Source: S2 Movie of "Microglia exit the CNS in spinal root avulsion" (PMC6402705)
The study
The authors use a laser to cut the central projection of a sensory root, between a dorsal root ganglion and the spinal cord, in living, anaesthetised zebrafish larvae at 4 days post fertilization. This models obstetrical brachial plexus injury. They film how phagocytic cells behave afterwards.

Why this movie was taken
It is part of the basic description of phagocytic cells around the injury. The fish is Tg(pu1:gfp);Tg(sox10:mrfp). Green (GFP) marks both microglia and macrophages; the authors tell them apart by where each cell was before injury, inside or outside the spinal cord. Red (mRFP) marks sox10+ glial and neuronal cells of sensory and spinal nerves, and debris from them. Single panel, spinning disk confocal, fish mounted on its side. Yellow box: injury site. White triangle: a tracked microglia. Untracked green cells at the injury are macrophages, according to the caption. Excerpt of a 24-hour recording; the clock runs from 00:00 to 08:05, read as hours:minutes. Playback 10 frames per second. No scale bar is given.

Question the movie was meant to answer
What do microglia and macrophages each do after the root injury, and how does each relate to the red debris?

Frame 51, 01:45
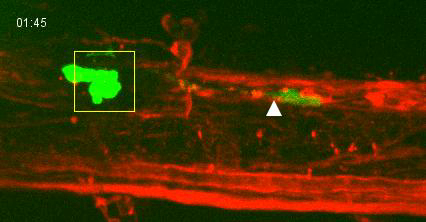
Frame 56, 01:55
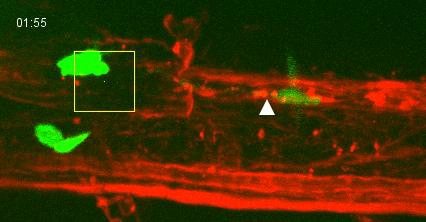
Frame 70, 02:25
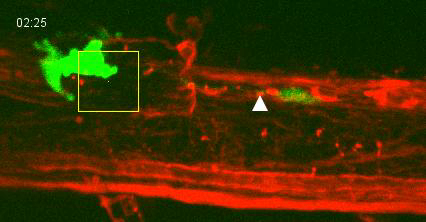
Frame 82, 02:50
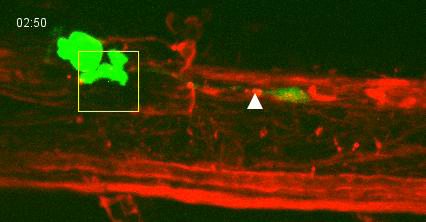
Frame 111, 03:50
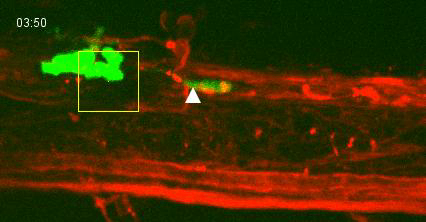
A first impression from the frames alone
The cell tracked after 04:40 may not be only the cell tracked before it: a dim phagocyte was already at the wound. Seen: thin GFP streaks lie at the dorsal wound edge at 01:45. Dim branched GFP is there from about 02:00 and overlaps an mRFP fragment from 03:55. The tracked microglia's body is still approaching at 04:20. Between 04:35 and 04:50 the tracking mark moves from the near side to the far side of the wound while the cell is masked by a saturated macrophage. When the macrophages clear by 05:25, only one dim mRFP-bearing body is evident where the dim branches had been. Inference: the branches were the microglia's own far arbor, or a second dim phagocyte was already there and the identities merged or swapped under the macrophage. The second case would change who acquired the dorsal-edge debris.

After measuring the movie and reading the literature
Tracked microglia keeps its identity under a macrophage
In one injured zebrafish, the red debris carried by a microglia can be followed through the moment a very bright macrophage hides the cell, so a swap of cells is unlikely; the faint green branches already at the wound may be that cell's own advance process, but no visible connection proves it.

Is the microglia marked after 04:40 the one marked before? A saturated macrophage covers the crossing, and faint green branches were already at the far side of the wound. The deciding tests, raw z-stacks and single-cell labelling, cannot be run here. This is one crossing in one fish.

The branches are real. The dorsal zone is empty in frames sampled from f10 to f44 and occupied from 02:00, and the branches move independently of the macrophages. The streaks at 01:45 lie along the drawn box and are not used.

The gap in the track exists only in green. The microglia carries bright red debris, and the macrophage showed little red beforehand. Cargo is present on one path in 17 of 17 time points from 04:20 to 05:40: two blobs approach, fuse at 04:35 and move to the place where the body is seen once the macrophages clear. A swap is therefore unlikely. Hand-over of cargo between cells is untested.

Whose are the branches? I favour the microglia's own far arbor, at about 60%. Its process tip advances toward the wound from f32 to f44, before any dorsal GFP. From f77 to f116 the near-side process fills its path in 16 of 17 time points, against none on a control line, and the body then follows it. Dim GFP afterwards is about that of body plus branches, leaving no room for a second full-size body. The dorsal debris spot leaves its site toward the body around 06:05-06:20. In S10, one of three other movies, a process also reaches the wound first, by eye.

Against this, the near-side process was complete in only 2 of 10 time points from f53 to f75, just when the dorsal branches appeared. A green patch inside the wound at f44 had no bridge to the tip and had largely gone five minutes later. The junction itself is hidden throughout. S20 Fig shows dim branches beside a bright macrophage in a fish classed as lacking microglia. A second dim phagocyte or macrophage protrusions thus remain possible, about 40% together.

The passages of the paper that I read do not mention the branches or the crossing. They report long microglial processes in the PNS, but not when macrophages are present. Branch-tip engulfment and process-first approach are known in zebrafish microglia. The result is mainly reassurance about this track, with ownership of the dorsal branches, and so who first held that debris, left open.

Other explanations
A) A second dim phagocyte was already there and merged, or left under a macrophage (about 20%). For: no seen link to the microglia, weak process at f53-f75, dim GFP cells at other wounds (S3) and dim branches in a fish the authors class as lacking microglia (S20 Fig); S18 Fig shows several dim microglia near one wound. Against: nothing dorsal before f44, no second body afterwards.
B) Thin protrusions of the bright resident macrophage (about 20%). For: they appear as it settles (f53-f58), and S20 Fig shows dim branches beside a bright macrophage. Against: dim branches and the dorsal spot persist as the macrophages leave (f152-f176).
C) Swap of the tracked body, or cargo hand-over (about 10%; this concerns claim 1, A and B concern claim 2). Against: cargo on one path in 17 of 17.
D) Glare or codec artefact: rejected for the branches after f58; not rejected for the f46-f51 streaks.

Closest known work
Nearest: PMC9674339 (opened, passages): zebrafish brain microglia engulf at the tip of long branches (about 20 um) and transport the phagosome to the body. Same kind of event; different tissue, and there cargo goes to the body, whereas here the body also comes to the branches.
PMC4553390 (opened, passages): zebrafish spinal microglia extend protrusions to an ablated neuron, then shift the body there, on average 27 min to engulfment. Same order; here it takes hours, with macrophages at the wound.
PMC6402705 (source, opened): microglial processes in the PNS when macrophages are absent.
Left as new: at most one cell in one fish, with a process-first arrival at a wound already holding macrophages, and the link unproven.

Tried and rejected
Continuous process from f39 onward: rejected, only 2 of 10 time points at f53-f75. The f44 wound patch as the process tip: not supported, no bridge and not sustained. Dorsal green pixel counts in f51-f116 as pure branch signal: contaminated by macrophage. First GFP totals included overlay lines and were replaced. GFP link between dorsal spot and body: present to f181, but made by saturated macrophage before about f152, and possibly by overlap in projection after that. Automatic S10 measure failed because overlays dominated it; only the visual reading is used. The 01:45 streaks were dropped. Distances are in pixels; no scale bar.

